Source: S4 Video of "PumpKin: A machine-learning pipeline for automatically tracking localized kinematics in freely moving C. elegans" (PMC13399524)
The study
The authors develop software to measure pharyngeal pumping (feeding) in unrestrained, unlabelled C. elegans, by following the grinder, the pharyngeal structure that processes food. They film day 1 adults, N2 (control) or eat-2 mutants, fed or starved for 1 h, on or off food.

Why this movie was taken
It is an additional example of grinder tracking in one worm on a bacterial (OP50) lawn. Genotype and prior feeding are not stated. Brightfield, stereomicroscope, no fluorescent label. Single panel: a 250 x 250 pixel region cropped from a 3840 x 2160 video and re-centred in each frame on the detected pharyngeal bulb (the part of the pharynx containing the grinder), so background shifts can come from the crop, worm or plate. The orange box is taken to be the Faster R-CNN grinder detection. Study recordings were 30 s at 22 frames per second; about half the frames in this file appear to be duplicates. No clock or scale bar.

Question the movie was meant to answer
Where is the box relative to the grinder in each frame, and how do the grinder and worm move over time?

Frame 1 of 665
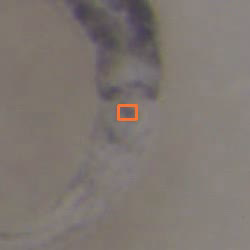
The pharynx, the worm's feeding pump, is a muscular tube that draws in bacteria through the corpus, passes them along the narrow isthmus and crushes them in the terminal bulb. There, muscle contraction moves the hard cuticular plates of the grinder, and relaxation returns them; the debris then crosses a valve into the intestine. In other studies, well-fed wild-type adults on food pump about four to five times per second, paced by cholinergic MC neurons acting through the EAT-2 receptor subunit and boosted by serotonin. Each pump should therefore appear as a brief shift of the grinder along the pharyngeal axis, which the tracker must separate from movement of the whole body.

Here the worm's front end is bent, with the pale pharyngeal region curving away from the granule-filled intestine toward the head. The intestine ends in a dark, arched front margin, and the paler terminal bulb lies just ahead of it. The detection box encloses a small dark patch near the bulb's midline, where the grinder should be, so the detection looks plausible, though individual plates are not resolved. A single frame cannot show whether the bulb is contracted or relaxed, nor whether the worm is feeding or crawling.

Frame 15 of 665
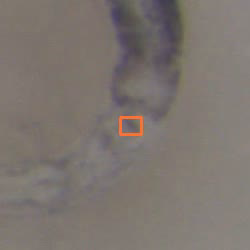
The worm is crawling forward while bending its front end more tightly, carrying its feeding pump along. Over about 0.6 s at the stated frame rate it advances about three-quarters of a body width, because the faint plate texture slips tailward past it. The pharynx swings progressively toward the inside of the curve, so the terminal bulb and isthmus now meet the intestine at a sharper angle. The intestine's front margin, nearly square across the body at first, becomes oblique: its outer side reaches farther forward, while the inner flank is indented. This fits body-wall muscles shortening on the inner side as the opposite muscles lengthen.

The paler swelling farther along the pharynx is probably the metacorpus, the pump's anterior bulb. The grinder patch stays inside the box just ahead of the intestine, turning with the bulb. Its small shifts show no repeated out-and-back stroke, so pumping remains unproven. With about eleven distinct views per second, strokes at four to five per second would be sampled only about twice each.

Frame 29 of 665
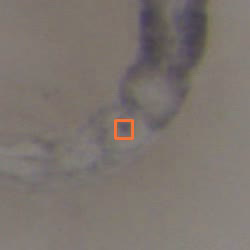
The worm keeps crawling forward, and its grinder now makes the first clear pump strokes. Relative to the gut, the grinder patch moves tailward and back twice within about 0.4 s, each shift about a tenth of a body width and completed between successive views. Contraction of the terminal bulb should pull the plates back and relaxation return them, so this is probably pumping at about five per second; two cycles are few, and box fit adds some noise.

Over about 0.6 s at the stated frame rate the worm advances a little over half a body width. The bend that was sharpest where pharynx meets intestine is spreading backward: the most anterior intestine tilts toward the pharynx, and a kink appears on its outer flank behind the pale chamber. Body-wall muscle probably shortens on the inner side in successive segments, helped by stretch-sensitive motor neurons, as other work on crawling suggests. The pale chamber at the front of the intestine looks rounder, probably because bending reshapes the soft gut wall, so this is not evidence of swallowed food.

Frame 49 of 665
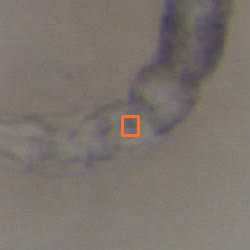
The worm now turns its front end mostly as a unit, rather than bending much further, and its forward crawl slows. Over about 0.9 s at the stated frame rate it advances less than half a body width. The pharynx keeps swinging toward the inside of the curve, but the intestine rotates in the same direction, so the angle between them tightens only slightly. That fits the body following the head into a turn, with inner-side muscle probably holding tension. The outer kink stays just behind the pale gut chamber, so it may mark an anatomical boundary there; this weakens my earlier reading of it as a contraction wave passing backward.

The intestine's front margin cups the back of the terminal bulb, probably because the stiffer muscular bulb indents the softer gut as they bend. Midway, the grinder patch shifts headward and gutward in alternate views for about half a second, matching the earlier strokes, so the bulb is probably still pumping at about five per second.

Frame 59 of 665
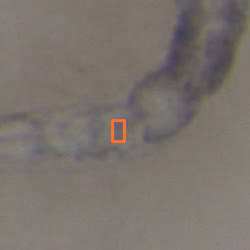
The worm keeps pumping as its front end turns. Inside the terminal bulb the boxed grinder patch alternates in successive views between a compact spot near the gut and a streak across the pharyngeal axis that lies farther headward. It makes two full cycles in about 0.4 s, with strokes of about a tenth of a body width. Contraction pulls grinder plates backward and relaxation returns them, so the compact views are probably the contracted phase. The rate again comes to about five per second.

Over about 0.45 s at the stated frame rate the worm advances about a third of a body width. The pharynx and anterior intestine rotate the same way, the gut at least as fast, and the angle between them no longer tightens clearly, so inner-side muscle is probably maintaining the bend. The outer kink stays behind the pale gut chamber, supporting an anatomical boundary, perhaps between the first intestinal cell rings, rather than a travelling contraction. The gut's front margin also fades near the midline; valve opening is possible, but a focus change is likelier.

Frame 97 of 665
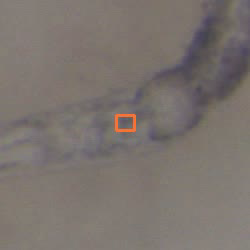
The worm is now undoing its bend: over about 1.7 s at the stated frame rate, the head swings back toward the outer side while the intestine keeps rotating as before, so the angle between pharynx and gut opens. The head's swing peaks partway through and then partly reverses. Body-wall muscle on the inner side is probably relaxing as the opposite side shortens, an alternation typical of crawling and foraging. Forward crawling slows and stops for most of the second half, then restarts sharply at the end. The outer kink stays behind the rounded gut chamber even as the body straightens, further favouring an anatomical boundary.

Inside the terminal bulb, the grinder keeps moving gutward and headward in alternate views, so pumping continues at about five per second even while the worm stands still. In other work eat-2 mutants pump far more slowly than wild type (PMC6499512), so this rate makes that genotype unlikely. Just before the end the box jumps well ahead of the bulb for two views while the grinder patch stays by the gut. That jump is a detection error, not a stroke.

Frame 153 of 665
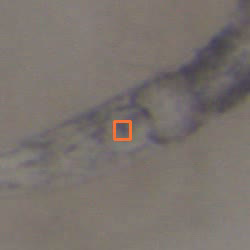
The worm keeps straightening its front end while its head swings from side to side and its forward crawl dies away. Over about 2.5 s at the stated frame rate, it lurches forward about half a body width at the start, then only creeps. The intestine comes steadily into line with the pharynx. The pharynx swings toward the outer side of the old bend, partly returns, then swings out again. Opposing head and neck muscles are probably alternating faster than the body muscle releases the bend, as in foraging or steering.

The bulb's outline and the gut's dark front margin sharpen alongside the head's edges, probably because head tilt changes focus. This supports focus rather than valve opening as the cause of the earlier fading.

The grinder patch moves gutward and headward repeatedly inside the bulb, most clearly near the start and again in the last second, at about five strokes per second. Strokes look weaker in between, but with only about two views per pump, sampling near the turning points can hide them, so this need not be a pause.

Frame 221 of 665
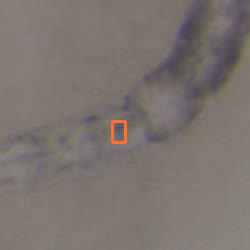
The worm stops and then reverses. For about 1.7 s at the stated frame rate it stays almost still on the plate; in the last 1.3 s it backs up about four-fifths of a body width, reaching about one body width per second. The plate texture now slips headward past it, and the bulb returns along the track it came by. As it backs, the anterior intestine turns sharply and the pharynx tilts the opposite way, closing the angle between them. In a reversal the bending wave runs from tail to head, so the gut turns toward the body behind it, not toward the head's earlier direction; the frames show this. Reversal command interneurons have probably switched the body-wall motor programme, but nothing here shows the trigger.

During the still phase, the head swings toward the inner side of the slight remaining curve and back. The boxed grinder patch keeps shifting gutward and headward in alternate views at about five per second, so feeding continues as the worm stops and starts to back up. In the last half second the shifts become small, perhaps only through sampling.

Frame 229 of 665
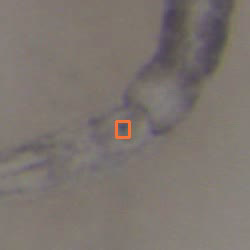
The worm is backing up at slightly more than one body width per second while it holds its bend. Over about 0.36 s at the stated frame rate, pharynx and anterior intestine rotate steadily in the same direction by similar amounts, so the angle between them hardly changes. Inner-side body-wall muscle is probably keeping its tension. The pharynx takes up the gut's former direction while the gut turns toward that of the body behind it, as backward crawling along a curved track requires.

The pharyngeal corpus becomes clearer, with a dark midline that is probably its lumen between pale muscular walls, though nothing shows it opening to draw in food. Inside the terminal bulb, the boxed grinder patch moves gutward, headward, gutward and headward again in successive views, so the pump keeps working at about five strokes per second during the reversal. Its change from a streak across the axis to a compact spot goes with these strokes, though sharper focus may add to it.

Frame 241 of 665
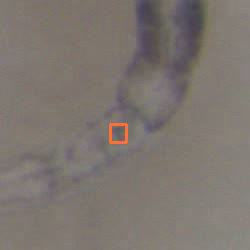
The worm is probably pumping while it backs up and its front end keeps turning. Over about 0.55 s at the stated frame rate, the grinder patch moves toward the gut and back toward the head three times, and the box widens each time the patch nears the gut. Terminal bulb contraction should pull the plates backward, and relaxation return them. The run of strokes continues without a break, and steady body rotation would not produce it. The rate, roughly five per second, resembles well-fed worms on food, but with only about two distinct views per cycle it cannot be told from a rate slightly below six. The changing box fit may exaggerate the stroke.

Meanwhile, the anterior intestine and pharynx rotate the same way, the gut somewhat more, so the angle between them tightens slightly. The bulb and isthmus now slope more steeply than the corpus, so bending reaches forward into the neck. That headward spread fits the worm's travel, which is still backward at nearly one body width per second.

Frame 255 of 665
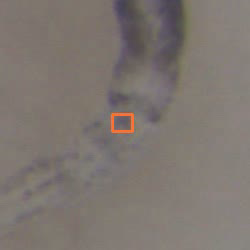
The worm's terminal bulb keeps pumping as its reversal slows. The grinder patch moves clearly toward the gut and returns headward twice within about 0.4 s, then goes gutward again and stays there for several views. Contraction pulling the plates back and relaxation releasing them would produce the cycles, and their spacing fits the earlier rate of roughly five per second. The quiet end may be a sampling effect, with views falling at the same phase of each pump, rather than a held contraction. The box also widens once without the patch nearing the gut, so box width is a less reliable sign of contraction than I suggested.

Over about 0.64 s at the stated frame rate the worm backs up less than half a body width, slower than before. The gut and pharynx rotate the same way, so their angle changes little. The corpus now slopes more steeply, much as the isthmus did before. Each part is taking the direction of the part behind it, as a reversal requires.

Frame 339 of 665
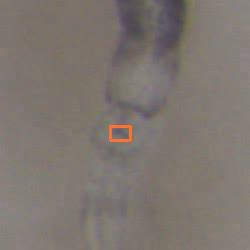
The worm ends its reversal, creeps forward again and straightens its front end. Over about 3.8 s at the stated frame rate, it backs up slowly for the first 1.5 s, rests, then advances about as far before stopping. The pharynx swings almost into line with the gut. The anterior intestine first turns the same way, then turns back, so opposing body-wall muscles are probably swapping contraction. The corpus aligns before the isthmus, which suits this late forward phase, when the bend again starts at the head.

In the last half second the pale chamber at the front of the gut lengthens and brightens, pushing the dark granule-rich gut tailward. Gut contents may be pressed forward into it, but the body behind is out of view and straightening could contribute.

Inside the terminal bulb, regular strokes are hard to see for about the first 2 s, then return clearly at about five per second. A slower or irregular spell is possible, though the box is missing in several early views while the dark patch stays visible, and in these the patch is misshapen and close to the gut.

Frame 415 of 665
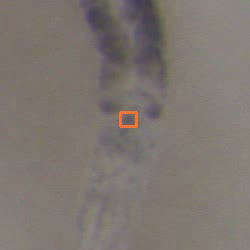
The worm stands still and feeds for about 3 s, then abruptly compresses the junction between pharynx and gut. While it is still, the swollen pale gut chamber holds its length and the grinder makes clear gutward and headward strokes at about five per second. As it moves gutward, the middle of the gut's front margin arches tailward with it, and it sags headward when the patch returns, so each bulb contraction probably tugs the valve region.

In the last 0.3 s at the stated frame rate, the worm begins to back up and the bulb moves tailward about half a body width relative to the gut. The chamber shortens, granule-rich gut comes nearer the bulb, and the grinder lies almost between two dark front corners of the intestine. Anterior body-wall muscle is probably shortening and driving the bulb into the soft gut, squeezing its contents tailward. In the defecation cycle, a posterior contraction is followed about 4.5 s later by an anterior one (PMC4657007). Here the chamber swells nearly 4 s before it collapses, which fits, but the posterior body is out of view and a roll or ordinary reversal posture remains possible.

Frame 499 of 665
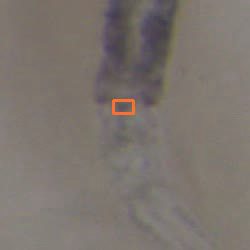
The worm finishes compressing its anterior gut, backs up, pauses, then crawls forward with its bend switched to the opposite side. Over the first half second at the stated frame rate, the pale chamber almost vanishes as the bulb settles between the gut's front corners. Backward travel lasts about 0.9 s in all, and after a pause of about 1 s the worm moves forward briskly, more than a body width by the end. The pharynx straightens while the gut keeps the old curve; the gut then straightens too, and the corpus swings sharply the other way ahead of the terminal bulb. This head-first order fits forward crawling.

The chamber stays short after the squeeze. That does not exclude defecation, because contents pushed tailward need not return when muscle relaxes, and in other work forward crawling rises after expulsion (PMC4657007). Expulsion itself is out of view.

The grinder strokes alternate clearly during the squeeze, fade for nearly a second in the pause, then return at about five per second. The fading could be a feeding pause or a sampling effect. The box disappears twice while the patch remains visible, which shows missed detections.

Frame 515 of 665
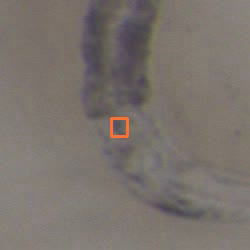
The worm crawls forward at about one body width per second while it deepens its new bend and passes it from the head back into the neck. Over about 0.7 s at the stated frame rate, the corpus first swings until it lies almost across the gut's axis; the isthmus and then the terminal bulb turn the same way, while the gut rotates little. Inner-side muscle is probably shortening in successively more posterior segments. The plate texture slips tailward throughout, so this is travel and not head search alone. The intestine's front margin becomes oblique, its outer corner now farther forward than its inner one. This mirrors the first bend and suggests that the soft gut is sheared or compressed on the inner side.

The grinder patch starts between the gut's front corners, moves clearly headward in the next view, then gutward again in the one after, fast enough for one pump cycle. Later shifts are much weaker, perhaps because views then fall at the same phase of each pump. The box is again missing once although the patch remains visible.

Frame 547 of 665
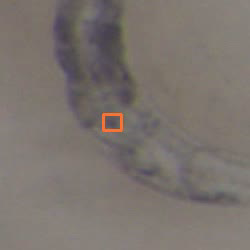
The worm crawls forward and passes its new bend back into the anterior gut, while its head makes a separate swing outward and back. Over about 1.5 s at the stated frame rate, it advances a little over half a body width. The most anterior intestine turns into line with the terminal bulb and a curve appears behind the short gut chamber. The corpus first opens the bend, is straightest about midway, then curves inward again. Inner-side body-wall muscle is probably shortening farther back while head muscles alternate faster, as in foraging or steering.

In the first half second the grinder patch moves gutward and headward three times, about five strokes per second, with some of the largest strokes so far, about an eighth of a body width. Strokes are weaker midway and regular again at the end. The pump therefore keeps its rhythm while the neck around it bends and straightens. The box is missing once while dark tissue remains visible ahead of the gut, so the tracker briefly loses the grinder in this strongly curved posture.

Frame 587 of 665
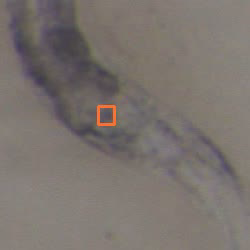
The worm is starting a new bend to the opposite side at its head while the older bend stays behind in the gut, making an S-shape. Over about 1.8 s at the stated frame rate, it crawls forward about seven-tenths of a body width. The most anterior intestine turns further into line with the terminal bulb and isthmus, leaving the old curve behind the gut chamber. Meanwhile the corpus straightens, hesitates almost in line with the bulb, then curves the other way in the last 0.6 s. Muscle on the formerly stretched side of the head is probably now shortening as its opponent relaxes, while the gut region keeps its earlier contraction. A fresh head bend ahead of an older one is what a head-to-tail crawling wave should give, and it goes with the forward travel seen here.

The grinder keeps stroking. About midway it moves gutward and headward in alternate views, three cycles in about 0.6 s, before the shifts shrink again. The pump therefore keeps close to five strokes per second as the worm changes its bend.

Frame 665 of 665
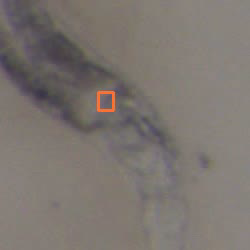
The worm crawls forward about one more body width, slowing almost to a stop near the end, as its new head bend spreads back into the neck. Two specks, probably on the plate, shift tailward together relative to the bulb. Over about 3.5 s at the stated frame rate, the corpus briefly straightens, then curves strongly; the isthmus and terminal bulb follow as the gut's older curve opens. This head-to-tail order fits muscle contraction passing backward and pushing the worm ahead. The gut chamber partly reopens as a short pale space with a sharp front margin, so luminal contents may be returning.

Clear grinder strokes at about five per second appear early on. After that the detector becomes unreliable: it drops the grinder twice, and in five views it jumps headward onto tissue ahead of the patch. In three late views, including the last, the box instead lies at or between the gut's front corners, far behind its place one view earlier. That jump is several times larger than a pump stroke, so the box has probably caught valve or gut tissue. The gut margin is also distorted in most of these views, so a deep backward movement of the valve region remains possible.

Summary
The worm's terminal bulb contracts to pull the grinder plates backward and relaxes to return them, while separate body-wall muscles bend and move the animal. At the stated 22 frames per second, the grinder strokes gutward and headward at about five per second in most of the movie, from about 0.8 s on, with weaker spells that may be pauses or sampling effects. The worm crawls forward while bending (0–7 s), stops, and reverses from about 9 s to 13 s along the track it came by, briefly reaching about one body width per second. It creeps forward, then stands still and pumps (15–18.5 s) with the pale front chamber of its gut swollen. Near 18.8 s the bulb is driven back into the gut, the chamber collapses and the worm backs up for about a second. This resembles the anterior contraction of the defecation cycle, but expulsion is out of view. From about 21 s it crawls forward again, passing a bend to the opposite side from head to neck to gut, and slows at the end.

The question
Largely answered. The box usually encloses the dark grinder patch in the terminal bulb, just ahead of the gut (frames 1, 59, 241). Of 333 distinct views, it is missing in 12 (for example 275, 381, 471, 505). In at least seven it sits ahead of the grinder (93, 95, 597, 619, 629, 631, 649), and in three late ones (647, 657, 665) it lies at the gut's mouth. Relative to the gut, the grinder shifts about a tenth of a body width in alternate views, which gives 5.0–5.3 strokes per second in most stretches. With eleven views per second, a rate just under six would look the same. Other work finds far slower pumping in eat-2 mutants (PMC6499512), so this worm is probably not one, though its genotype is not stated. Plate texture reveals travel despite re-centring: forward, a reversal, a stop, a second short reversal, then forward.

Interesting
First, the front gut chamber lengthens near 15 s, stays swollen while the worm stands still, and collapses near 18.8 s (frames 325–425). In other work the posterior and anterior contractions of defecation are about 4.5 s apart, and forward crawling rises after expulsion (PMC4657007). Confidence in defecation is moderate to low, because a roll or reversal posture could reshape the chamber; a whole-body view with the anus visible, or gut calcium imaging, would test it.

Second, pumping keeps nearly the same rate during forward crawling, standing still and backing up (frames 51–91, 223–251, 371–395). The feeding rhythm seems largely independent of crawling direction. Confidence is high for the strokes and moderate for the constant rate; faster recording without duplicates would show small changes and whether the weak spells (261–309, 431–449) are true pauses.

Third, the head reverses its swing while the gut keeps its older curve (frames 97–153 and 515–547). Head motor circuits may steer partly independently of body bending. I am moderately confident of the movement but not its cause; whole-worm tracking with calcium imaging of head and body muscles would test it.

